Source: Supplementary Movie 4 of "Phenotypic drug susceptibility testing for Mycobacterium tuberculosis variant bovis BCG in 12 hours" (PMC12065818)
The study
The authors load mycobacteria into microchambers (50 × 60 × 1 µm) on a microfluidic chip, supply medium with or without an antibiotic, and follow growth by time-lapse phase-contrast microscopy. At the end of each chamber, narrow constrictions hold the cells back while medium flows over them to a back channel.

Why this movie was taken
It belongs to a test on mixed populations. Mycobacterium tuberculosis variant bovis BCG Russia wild type (streptomycin-susceptible) was mixed 99:1 by volume with a streptomycin-resistant strain (RpsL K43R). Plain medium ran for 3 h, then streptomycin at 1 mg/L was added and kept on. One microchamber view, phase contrast only, with no fluorescent marker, so strain is not colour-coded. The white arrow was drawn by the authors to mark a place of interest. The printed clock runs from 00:00 to 48:00 (hours:minutes); BCG was imaged every 10 min. Scale bar 5 µm.

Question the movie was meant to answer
How do the individual cells in this chamber behave before and after streptomycin is added, and do they differ from one another in growth?

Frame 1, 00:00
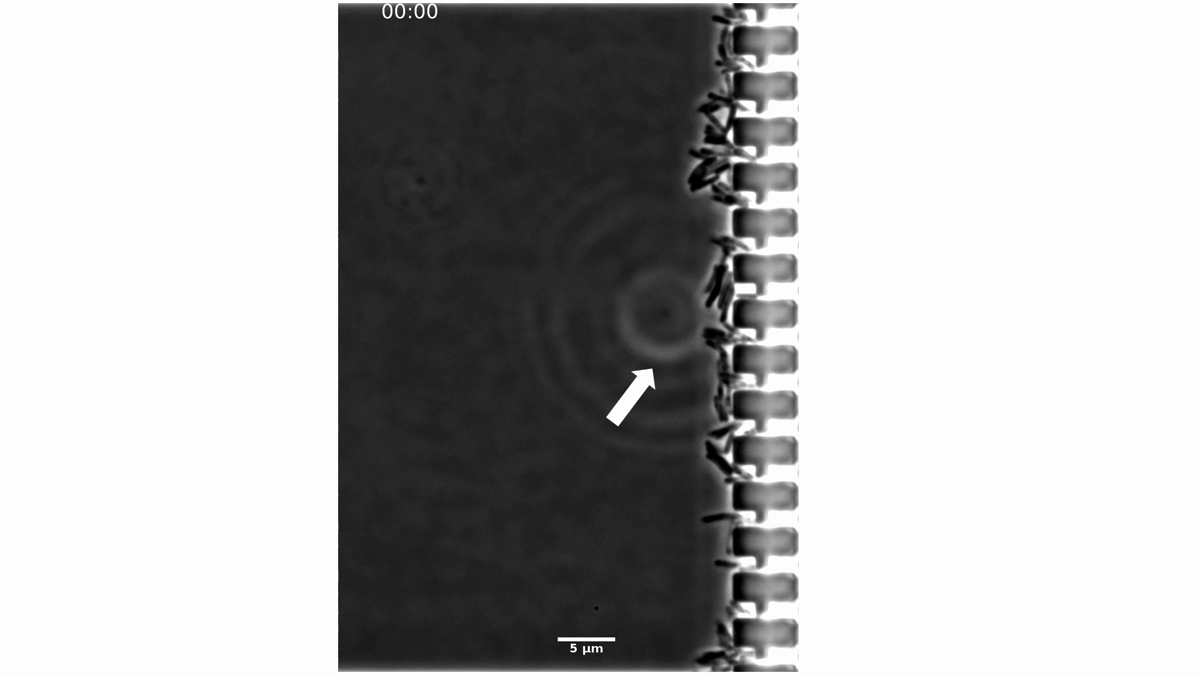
The chamber holds a few dozen BCG bacilli, slow-growing mycobacteria that elongate mainly at their poles and, in other work, take most of a day to double (about 23 h, PMC11853077). Flow has carried them against the constrictions, where they lie as separate short rods, singly or in small, loosely tangled clusters, and some are wedged into the gaps. Medium passing over them supplies nutrients and will later bring the drug, while the 1 µm depth keeps the cells in nearly one layer, so new biomass should push back into the empty chamber.

Streptomycin binds the 30S ribosomal subunit near protein S12 (RpsL) and the decoding site, causing misreading and faulty proteins. The K43R change in S12 prevents this while the ribosome still translates. With a 99:1 mix by volume, probably very few of these cells are resistant, and nothing in their shape tells the strains apart. Only growth under drug can.

At 00:00 the cells are in plain medium, and their dense, sharply outlined bodies suggest intact cells, though one frame cannot show whether they are growing. The authors' caption says the arrow indicates resistant cells. Its tip ends among out-of-focus rings with no resolvable bacterium inside, so the rods at the nearest constrictions are the likely candidates, but this frame does not show which of them is resistant.

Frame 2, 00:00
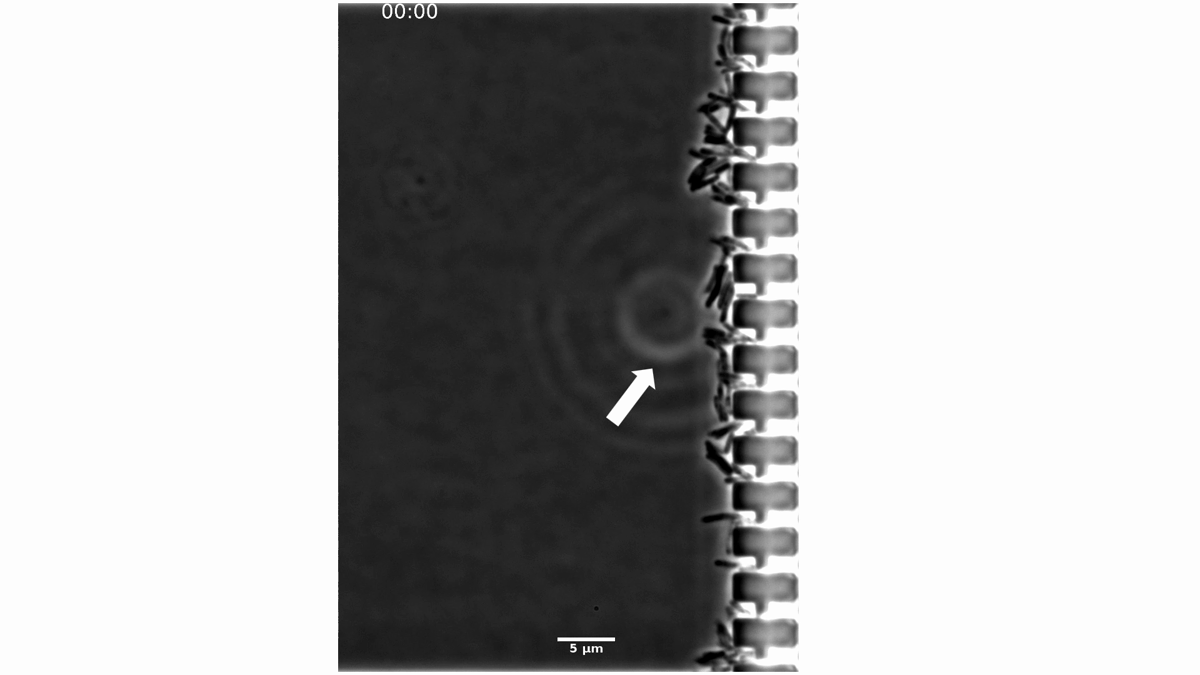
The bacilli have not changed, because the clock still reads 00:00 and this is the same moment held on screen: every rod along the constrictions keeps its length, angle and neighbours. The stillness therefore says nothing about growth or arrest. It simply fixes the starting arrangement, in plain medium and before any streptomycin, against which each cell's later elongation or standstill can be judged.

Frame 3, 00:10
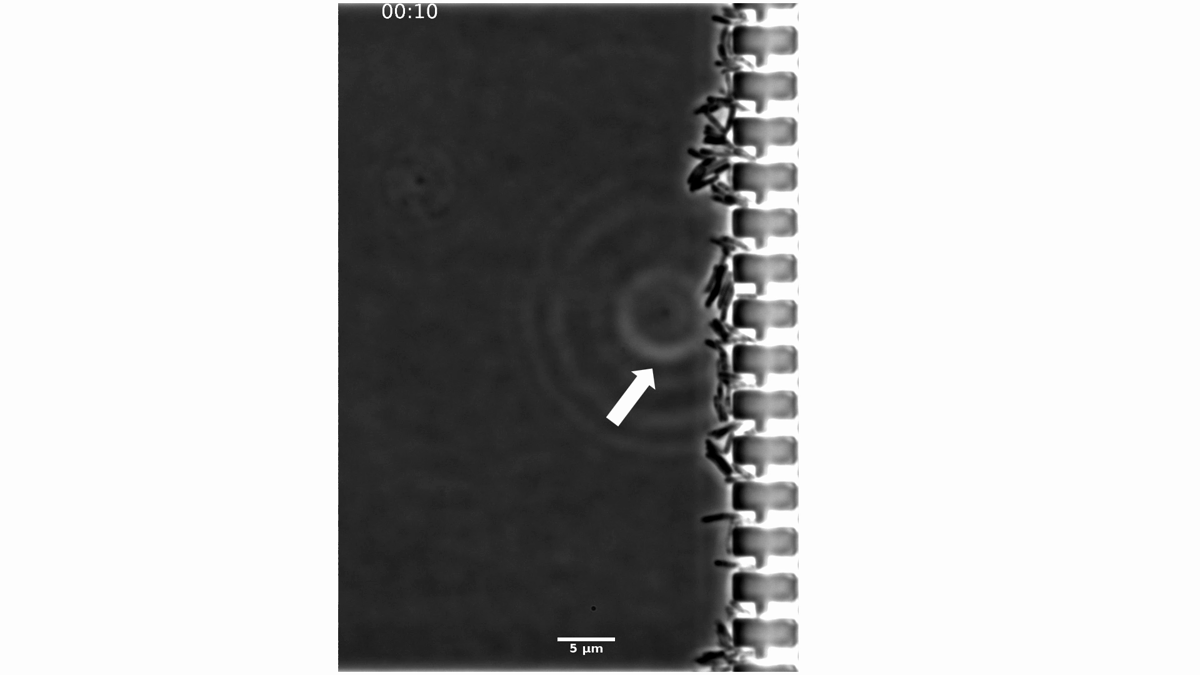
The bacilli are still settling against the constrictions in plain medium, and no growth can be seen yet. In the small group beside the ringed area, rods that lay bunched across the mouth of one gap now lie apart at a steeper angle, while nearly all the others keep their positions and lengths. Mycobacteria have no flagella and do not swim, so the medium flow probably turned these loosely held cells. A sudden snap at division can also swing mycobacterial sisters apart, but the cells were already bunched and overlapping, so these frames cannot show that one rod became two.

Lack of visible elongation is expected: if BCG doubles in roughly 20 h, a 2–3 µm rod would gain only about 0.01–0.02 µm in 10 min, too little to resolve here. The interval therefore says nothing about viability or resistance, and the arrow still marks no resolvable cell.

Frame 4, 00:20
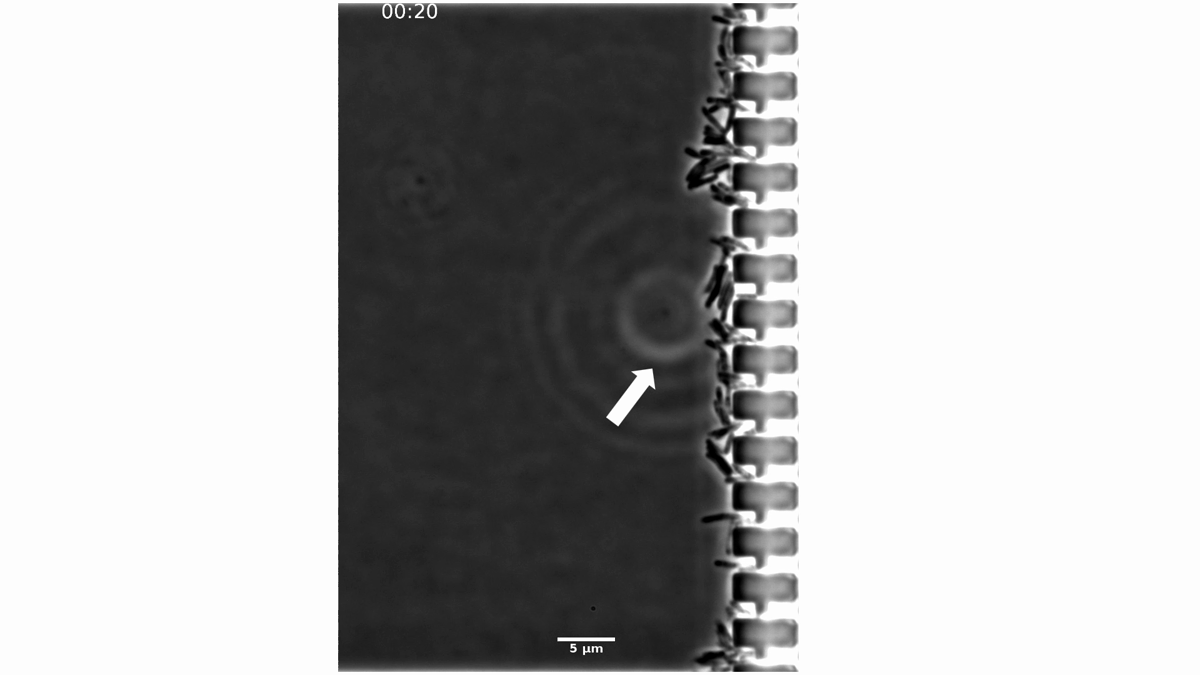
The bacilli are still being repositioned by their surroundings, with no resolvable growth. In the loose cluster up the row from the arrowed area, one rod that reached outward into the chamber has swung in by roughly half a micrometre at its free end and now lies diagonally, closing up a small triangle of cells against the constriction. The rods just below it tilt only slightly, and nearly all others, including those wedged in gaps, stay put.

A shift this large in 10 min is far too fast for polar elongation in BCG, and no cell is visibly longer or newly separated. The likely cause is medium flow pressing a loosely held cell toward the outlet, with its neighbours acting as a pivot. The group beside the arrowed area, which moved earlier, is now still, so settling seems local and intermittent. The drug has not been added yet, so none of this distinguishes susceptible from resistant cells.

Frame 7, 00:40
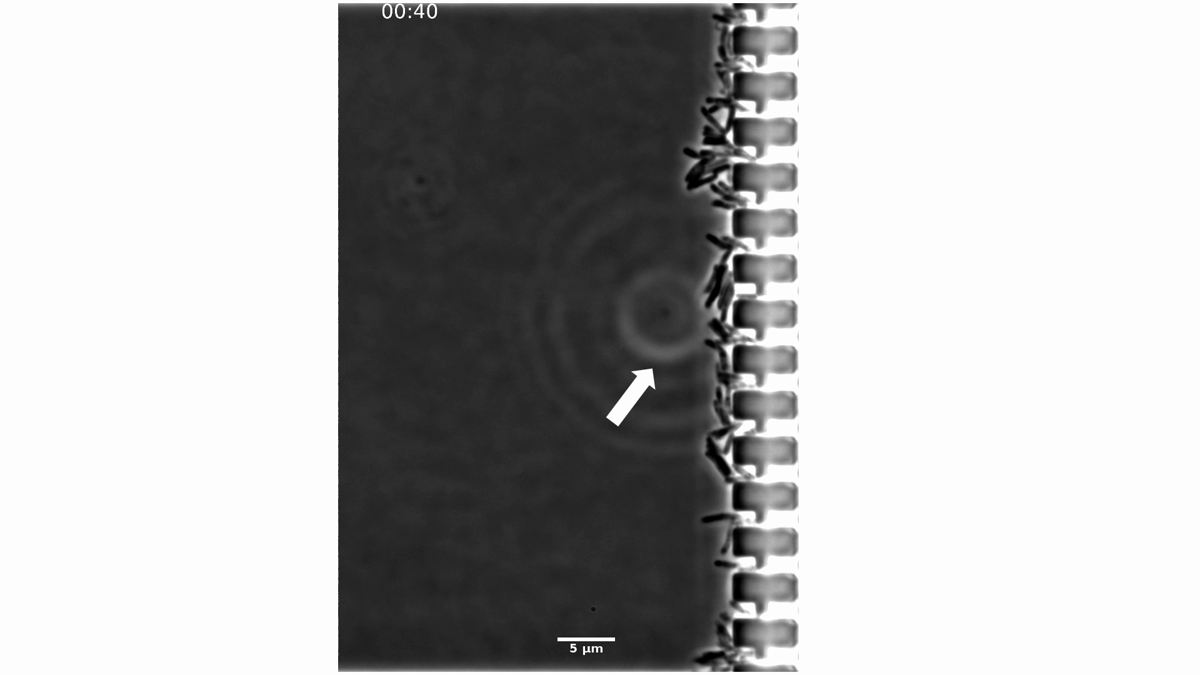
The bacilli are still being nudged in plain medium, with no resolvable growth, and this time several loosely held cells swing outward together. Up the row from the ringed area, a rod held at a gap tips away from the constrictions and now projects obliquely into the chamber, its free end shifting by about half a micrometre. At the foot of the large cluster, short cells fan apart by roughly 0.3 µm. Farther down, a faint rod that lay flat against the constriction wall beside the lone projecting cell tilts out by about 0.4 µm. The group beside the ringed area and the lone projecting cell itself hold their positions and lengths.

At BCG's usual pace, 20 min would add only a few hundredths of a micrometre per cell, so these shifts are not growth. Outward tilts in separate places suggest a brief drop in flow or pressure acting on rods anchored at one end, although each could have slipped on its own. Streptomycin is still more than two hours away, and the arrowed area still contains no resolvable bacterium.

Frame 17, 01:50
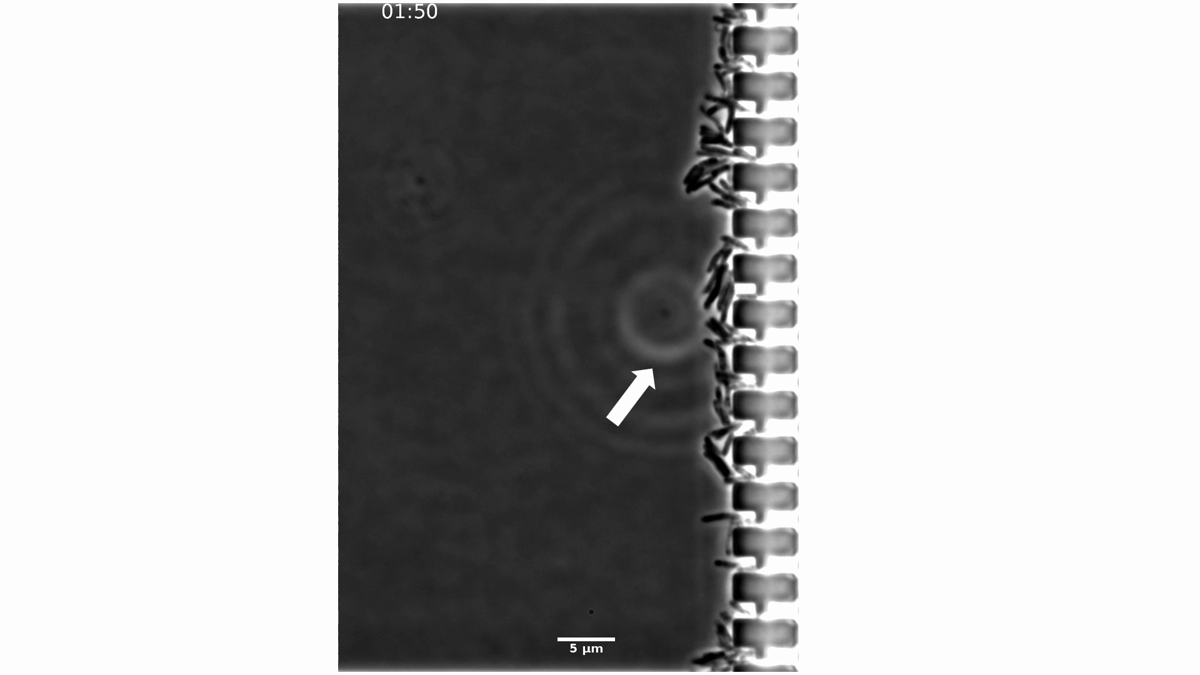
The bacilli stay almost still for most of this interval, then two neighbouring groups shift together between 01:30 and 01:40, which points to a brief change in medium flow or pressure rather than growth. Up the row, the rod that projected from the large cluster folds in toward the constrictions and the cells around the small triangle above it are rearranged. At the upper end of the group beside the ringed area, the rod that jutted from its gap folds down against its neighbours, which keep their places. Farther down, the faint rod beside the lone projecting cell had already dropped back against the constriction wall by 01:20; it is still there, only harder to see, so it has neither lysed nor washed away.

Growth or a division snap would not be expected to move separate groups at the same time. At BCG's pace, 70 minutes adds only about 0.1 µm per rod, which reorientation would hide. The cells are still drug-free, so susceptibility remains untested.

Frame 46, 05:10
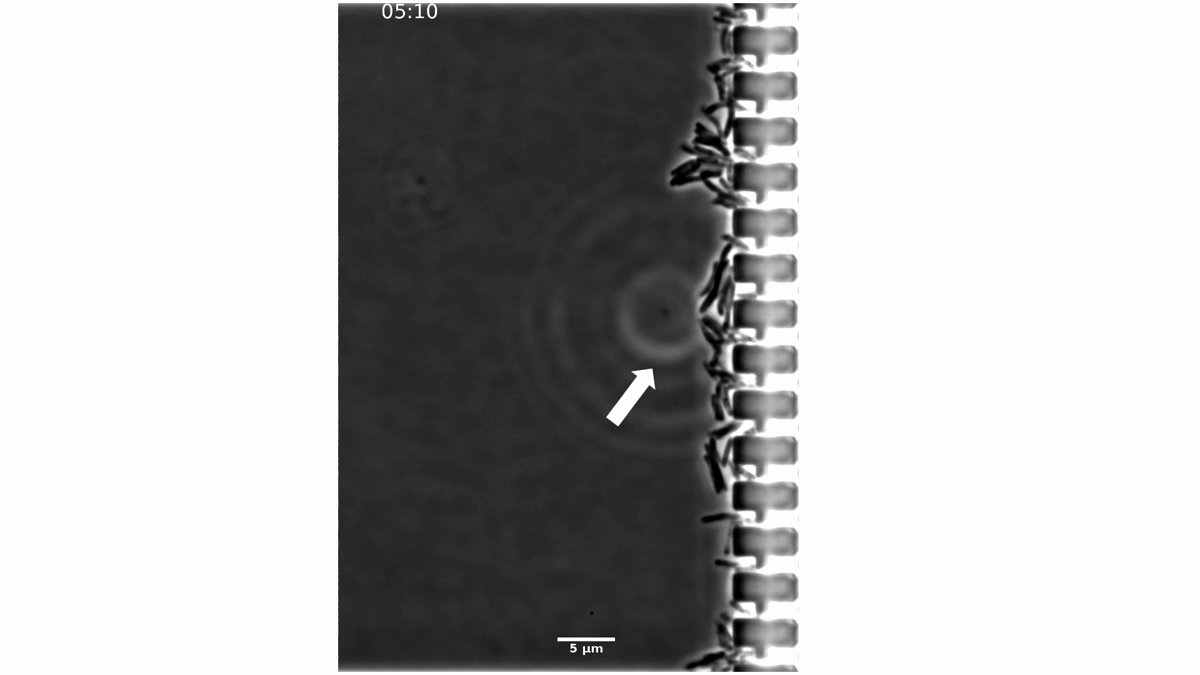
The bacilli in the large cluster up the row are probably starting to push one another apart as they grow. Its outer edge advances gradually by about 1 µm into the chamber, mostly after 03:20, and the rods fan out. Flow should press cells toward the constrictions, so this outward spread fits accumulated elongation of crowded cells better than the passive settling seen earlier, although pivoting contributes and no division can be resolved.

Elsewhere reorientation dominates. A rod below the ringed area swings out by 02:20 and folds back by 04:30, and the lower triangle collapses into steeper rods. The lone projecting cell shows no clear lengthening, though only about 0.3 µm would be expected.

Streptomycin has now been supplied for about two hours. Susceptible cells may still grow while the drug enters and faulty proteins accumulate, so this spreading does not identify resistance. No body has visibly lysed, and the arrowed area still holds no resolvable bacterium.

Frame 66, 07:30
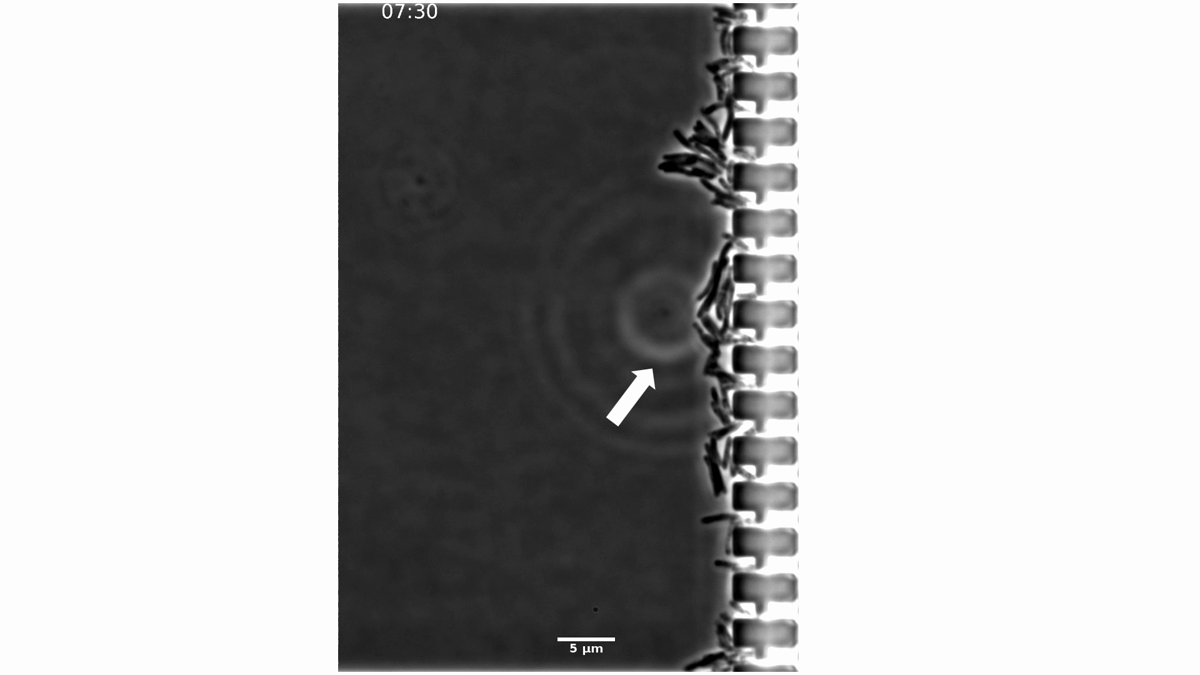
The bacilli in the two crowded groups are probably still adding length about four and a half hours into streptomycin, since both spread against the flow. In the large cluster, the outermost rods swing gradually from oblique to nearly perpendicular to the constrictions, and their tips advance about 1 µm farther into the chamber. Beside the ringed area, the rods bow outward by roughly half a micrometre, and from about 06:20 those at its lower end separate from their neighbours. At BCG's pace each rod should gain only 0.2–0.3 µm, so much of the advance must be pivoting, probably driven by small elongations summed across touching cells.

The lone projecting cell shows no clear lengthening and most sparse rods barely move, but without neighbours to push, slow growth would be hard to see. Susceptible cells may carry on growing until misread proteins build up, so this contrast does not yet separate the strains. No lysis or clear division is visible, and the arrowed area still holds no resolvable bacterium.

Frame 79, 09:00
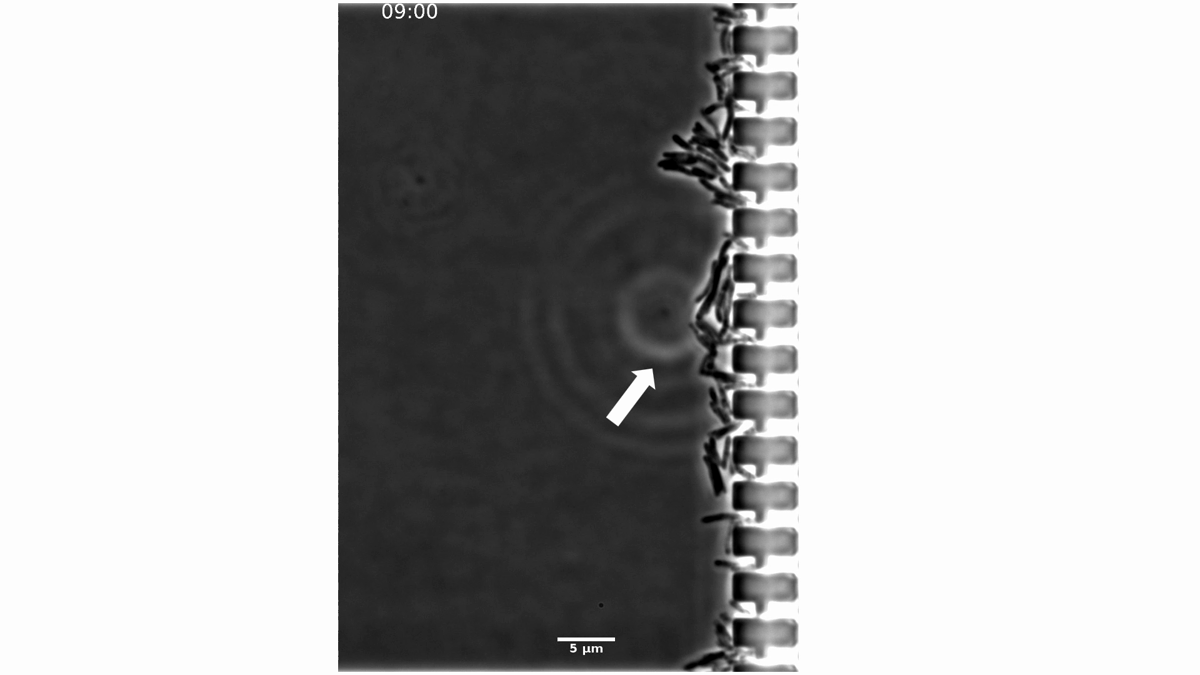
The bacilli in the crowded groups go on pushing and sliding against one another about six hours into streptomycin, but their spread into the chamber is now slight. In the large cluster the tips stop advancing, while the tightly bundled rods at its outer edge gradually open into a fan with visible gaps between them. Beside the ringed area, the outer corner of the group bows out by another 0.3 µm or so, and just below it the short rods pull apart and tilt.

Residual elongation probably drives this, since each rod should add only 0.1–0.2 µm in 90 minutes at BCG's drug-free pace, though pivoting in the flow could account for much of it. The stalled tips are therefore not evidence that streptomycin has stopped growth: the rods may simply be spreading sideways. The lone projecting cell and the sparse rods do not visibly change. No cell clearly divides, lyses or outgrows its neighbours, so no resistant cell can be singled out yet.

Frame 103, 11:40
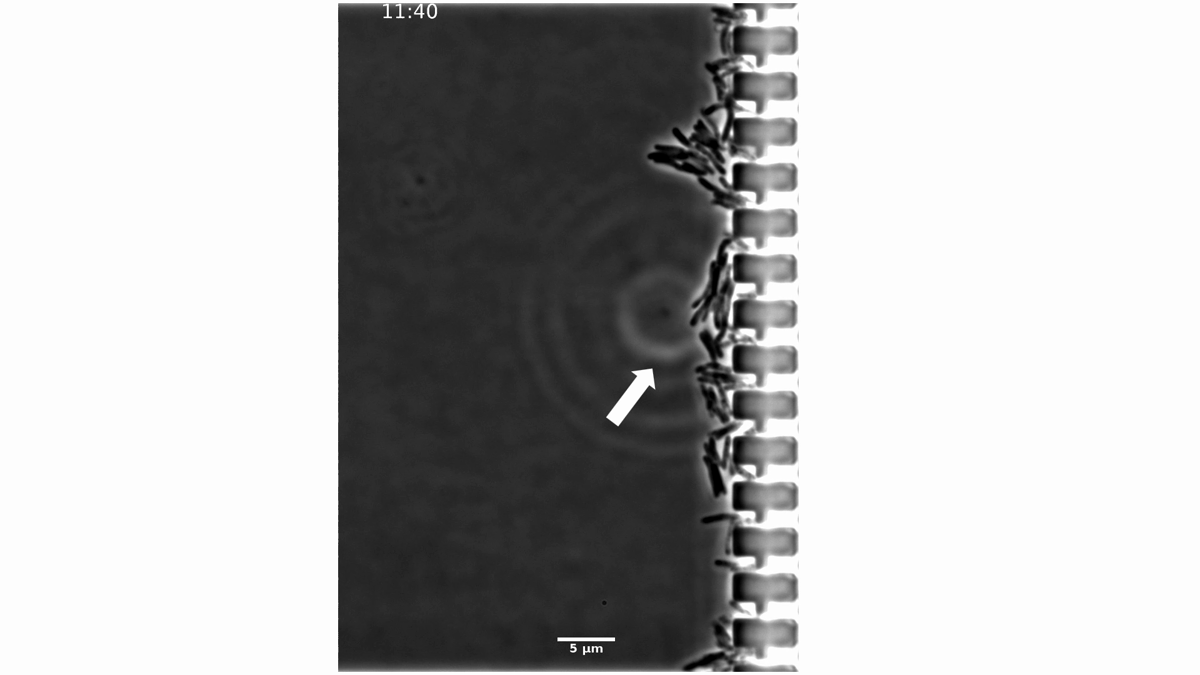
The bacilli in the large cluster are pushing into the chamber again, nearly nine hours into streptomycin. Their tips advance about 0.9 µm, mostly between 10:00 and 11:10 and partly in steps, as the outer rods draw into a narrower point. Each rod should add only about 0.2–0.3 µm even without drug, so sliding and pivoting must account for much of the advance. The earlier stall was therefore probably a pause in rearrangement, but the steps do not show how much these cells still grow.

Beside the ringed area, the cells form a bowed arch whose lower corner is reworked between 09:40 and 10:20, when its rods cross over and short pieces slide out below it. The arch then holds until 11:20, and its lower end gives way by 11:30: the rods at its corner swing down and crowd against the short cells below. Growing rods probably loaded this arch until it buckled. A division snap could have triggered it, but none is resolved. The large cluster barely moves at the moment of buckling, which argues against a chamber-wide flow pulse.

The lone projecting cell and most sparse rods remain unchanged, and no cell visibly lyses or clearly outgrows the rest, so resistance is still undetermined.

